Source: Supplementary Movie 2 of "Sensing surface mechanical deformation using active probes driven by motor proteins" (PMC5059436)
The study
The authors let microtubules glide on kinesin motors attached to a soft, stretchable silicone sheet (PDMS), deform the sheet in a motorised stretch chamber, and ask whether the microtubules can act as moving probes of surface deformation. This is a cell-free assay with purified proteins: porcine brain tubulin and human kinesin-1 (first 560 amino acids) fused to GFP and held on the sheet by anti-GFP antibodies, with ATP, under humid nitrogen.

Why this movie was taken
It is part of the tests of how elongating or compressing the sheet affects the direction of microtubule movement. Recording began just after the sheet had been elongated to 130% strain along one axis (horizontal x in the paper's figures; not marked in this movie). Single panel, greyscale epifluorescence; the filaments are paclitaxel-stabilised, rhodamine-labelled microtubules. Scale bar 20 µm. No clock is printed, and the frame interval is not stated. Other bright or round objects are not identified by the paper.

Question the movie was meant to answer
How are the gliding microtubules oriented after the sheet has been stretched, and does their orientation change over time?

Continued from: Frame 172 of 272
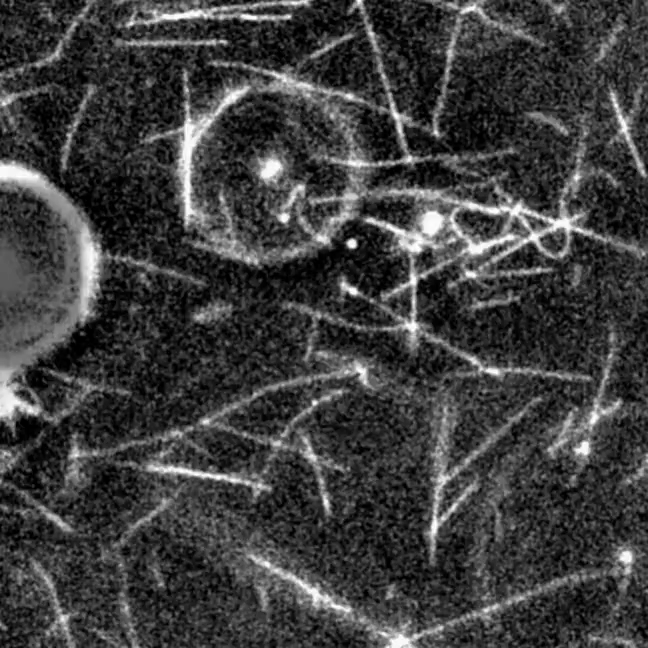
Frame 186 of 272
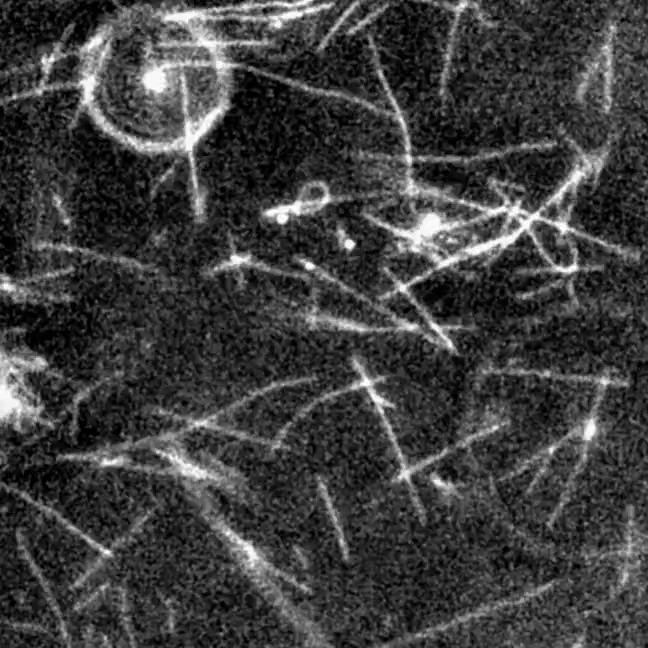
Kinesins still drive well-held filaments about 5 µm, their usual pace over this slightly longer interval, but loosely held ones rotate much more. On the right, the pivoting microtubule swings past vertical by about 28° in all. Most of the turn comes before the last third, while its lower end shifts comparatively little. It then slides roughly 2 to 3 µm along its new axis, probably because motors recaptured its length. Such continuous rotation makes the replacement filament I allowed for less likely.

Below the old cluster, the near-vertical microtubule tilts to about 50° from horizontal, so it did not keep its heading as I had suggested. A steep mid-field filament bends late near a crossing, its leading part turning nearly vertical.

As the smaller ring moves away, a filament is exposed with a loop about 3 µm across beside a stationary bright spot, perhaps buckled against a pinned tip. Both rings drift the same way, the smaller about 16 µm, consistent with flow. About half of the filament length remains within 30° of horizontal, despite these swings.

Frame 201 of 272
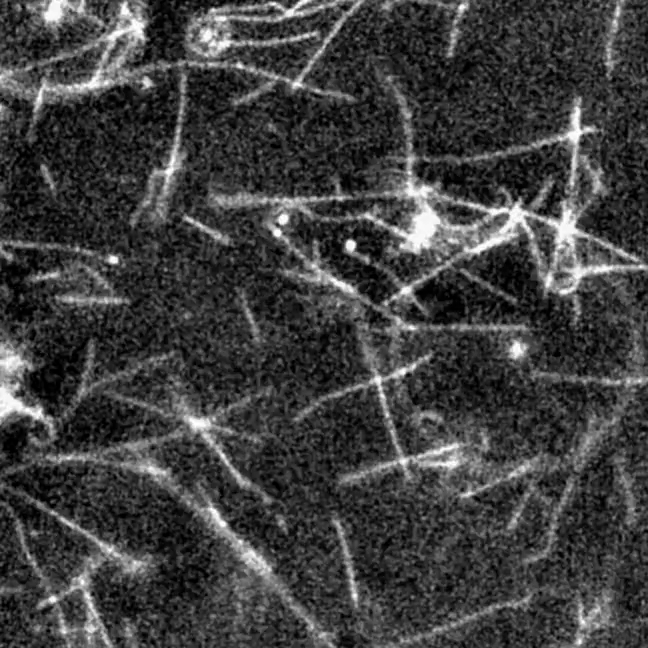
The kinesins keep their usual pace, about 4 to 5 µm over this interval, on both near-horizontal and steep microtubules. The looped filament gains nearly that length steadily as its free end slides past the stationary bright spot, then the loop opens late into a nearly straight line. Its tip was therefore not pinned there, as I suggested; motors probably drew out the slack until the coil released.

Where the ring has drifted off, a near-vertical microtubule swings its lower end about 3.5 µm while its upper part moves little, probably pivoting on upper motors. The oblique filament crossing it comes apart: one piece slides away, while the other stays and kinks at the crossing. It either broke, or two overlapping filaments parted.

On the right, the long oblique line loses its upper arm early and a near-vertical filament appears beside it, by pivoting or replacement. Mid-field, a filament turns about 10° toward the field's horizontal. Such opposing turns leave the balance much as it was, with about half of the filament length near-horizontal and a quarter near-vertical.

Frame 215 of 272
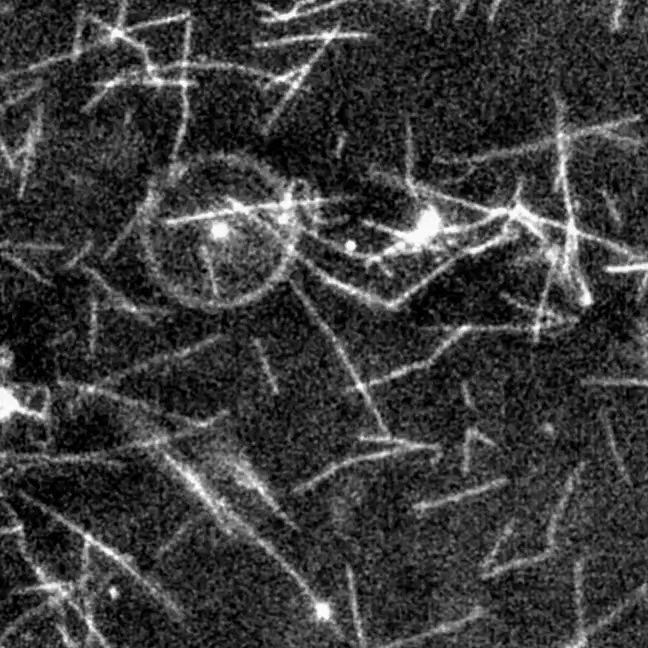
The kinesins keep their usual pace, about 4 to 5 µm, but fluid above them probably redirects one filament. The mid-field steep microtubule glides forward near 72°, then swings quickly to about 58° and keeps that angle. Its upper end moves sideways several times faster than gliding, just as a drifting body passes the same way. That suggests flow or contact pushed a loosely held leading part before motors fixed the new heading, though local tip capture is possible. Its turn toward the field's horizontal is therefore weak evidence for stretch guidance.

The body's bright centre travels about 35 µm while its concentric ring shrinks, as expected for an out-of-focus particle changing height, not a motor-borne structure.

At upper left, the forked filament resolves into two microtubules sliding apart, so overlap explains that fork better than breakage. At lower right, a microtubule threads about 5 µm through a bend that barely moves, again following its tip's path. Near-horizontal headings still lead, at about half of the filament length against a quarter near-vertical.

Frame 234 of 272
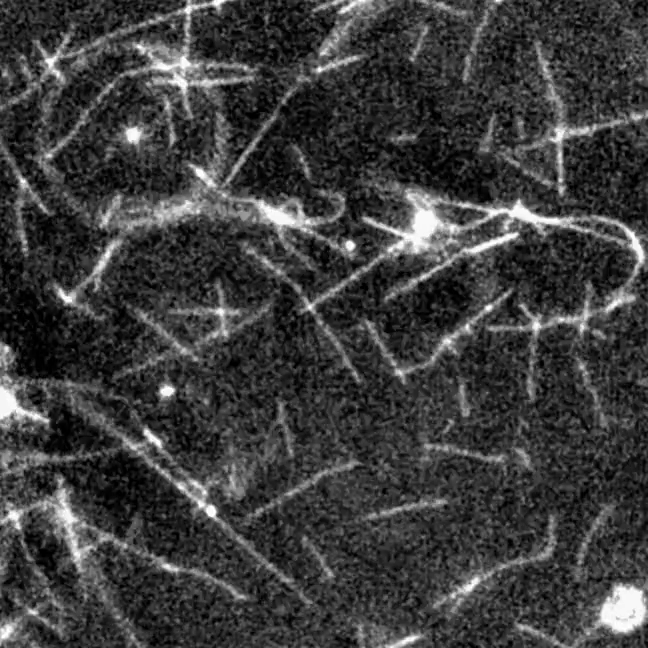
The kinesins keep well-held filaments at their usual pace, about 6 to 7 µm over this longer interval, while snags store and release bending energy. On the right, a tight fold beside the long oblique line gives way late and abruptly to a broad U, bulging about 6 µm outward. Probably a hold failed and a bent microtubule sprang wider with its ends still restrained, though motors may also have fed in length.

The stationary spot that the looped filament had passed now sits in a bright, many-armed hub, so its release there was only temporary. One arm hooks, curls into a loop about 3 to 4 µm across, then opens slightly. Debris or entanglement probably restrains it while motors push.

The long mid-field filament's leading part bends toward the field's horizontal, to about 42°, as it nears the hub, while its rear stays near 57°, consistent with tip-led steering. Beside it, a short steep microtubule and a shallow one meet end to end and only look like a V. The shallow preference has slipped, from about half of the filament length near-horizontal to about 40%.

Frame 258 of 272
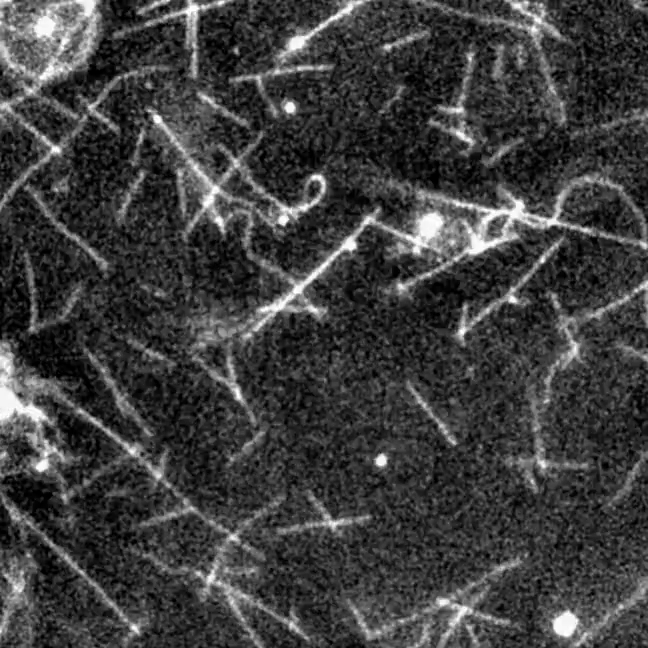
The kinesins gradually pull the many-armed hub apart. One microtubule slides out at the usual gliding pace, its tip advancing about 7 to 8 µm, and ends straight and roughly 14 µm long. The haze around the hub thins mostly late, so debris probably lifted away as the filaments left. An arm still held at the remaining bright spot narrows to a hairpin, then opens late into a loop about 3 µm across.

Another microtubule withdraws its rear from the neighbouring bright cluster while gliding about 8 µm. It then swings late from about 30° to 43° from horizontal, probably because the restraint on its rear was lost.

The mid-field V comes apart along its own seam: the shallow microtubule glides off at its angle while the short steep one slides the opposite way, each driven by its own polarity.

On the right, the broad U extends beyond view. The shallow preference is now largely gone: about 34% of filament length lies within 30° of horizontal, close to the third expected at random, and oblique headings, at about 40%, have become the commonest.

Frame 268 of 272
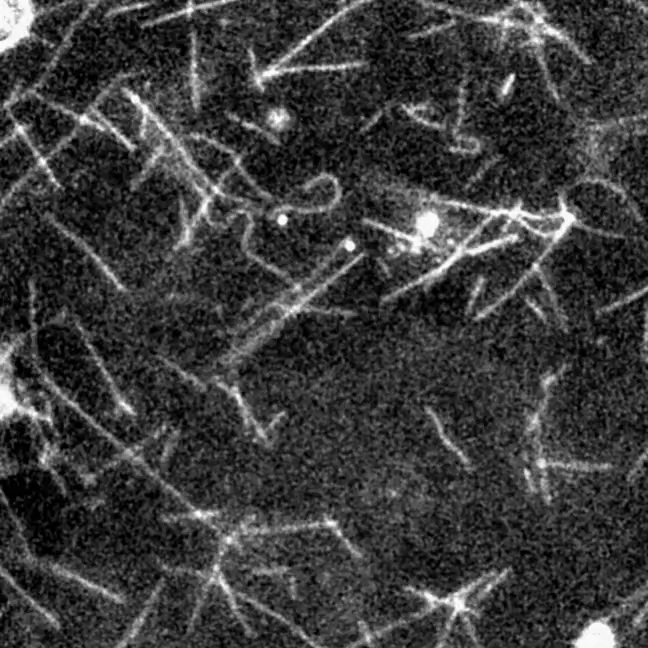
The kinesins keep well-held filaments at their usual pace: microtubules on near-horizontal, oblique and near-vertical headings slide lengthwise about 3 to 4.5 µm. Lower in the field, a near-horizontal filament and a short oblique one cross, then move on their separate courses until only their ends touch. What looks like a sharp bend is therefore two microtubules, not buckling.

Beside the stationary bright spot, the loop opens in steps: its free tip parts from the shaft first, then the curl widens into a hook about 4 to 5 µm across, lying just clear of the spot. Its hold probably weakened, letting bending energy relax. On the right, a steep microtubule glides into the crossing at the foot of the U, where strands bow and brighten into a knot.

The line I described swinging to 43° later shows two parallel strands about 2 µm apart, so it was probably two overlapping microtubules, though one filament shifting sideways might blur similarly. Near-horizontal headings stay close to the random third, and oblique ones remain the commonest, so the early shallow preference has not returned.

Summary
Kinesin-1, anchored to a stretched silicone sheet, uses ATP to slide stabilised microtubules. Each filament's polarity sets its travel direction, and motors that catch its free tip set its path. The movie has no clock, so times are frame numbers; it holds each of 57 distinct images for about five frames, so sudden events are timed only that finely.

Well-held microtubules moved about 0.3 µm per frame throughout (0.23–0.36 in seven followed), on near-horizontal, oblique and steep headings, with neighbours often going opposite ways (48, 67, 157–162). Most crossed each other freely.

Where a filament was held, probably by debris or entanglement, motor thrust bent it. A loop beside the bright cluster opened between 30 and 67, then folded by 86. An upper-left knot formed by 101 and cleared by 119; a filament there bowed from 143 and stood straight again by 162. Another loop opened at 186–201, and a hub formed by 234 and loosened by 258.

Loosely held filaments pivoted (129, 172–186), while rings and round bodies drifted in the fluid, independently of the motors (133–215).

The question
Just after elongation, microtubules favoured shallow headings, without all sharing one axis. About 53% of filament length lay within 30° of the field's horizontal, against a third if random. The preference stayed near 46–61% until about 114, was weaker but still present to 215, and fell to about 32–34% by 258–268, when oblique headings were commonest. So orientation did change: an early bias was largely lost.

Individual turns went both away from horizontal (101, 172) and toward it (114, 201, 215), often at contacts or during pivoting. There is no pre-stretch view, unstretched control or marked axis, and the field is small, so stretch is a plausible but unproven cause.

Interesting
1. The bias faded after roughly 70 µm of gliding. Elsewhere, gliding paths lose direction over 0.1–0.5 mm (PMC8866476), so ordinary tip wander may explain part or most of the loss, helped by contacts and pivoting. In the paper's compression movie, headings start mostly near-vertical (about 56%) and also fade (about 36% late), suggesting that strain sets an axis gliding then erases. Fairly sure of the fade, unsure of cause. Test: compare stretched sheets with and without ATP, imaging before stretch.

2. Some microtubules pivoted through large angles, then resumed gliding (172–186). Motor attachment may be patchy, letting flow or thermal motion blur the strain readout. Fairly sure of pivoting, unsure of cause. Test: image kinesin-GFP by TIRF (surface-selective fluorescence), vary motor density, and control flow.

3. Loops and sharp bends often reopened (162, 201), suggesting largely elastic bending; microtubules buckled by sheet compression also straightened once ATP let them glide (PMC4657045). Fairly sure for the loop at 186–201; elsewhere identity is uncertain. Test: sparsely label filaments, image faster, and filter out aggregates.

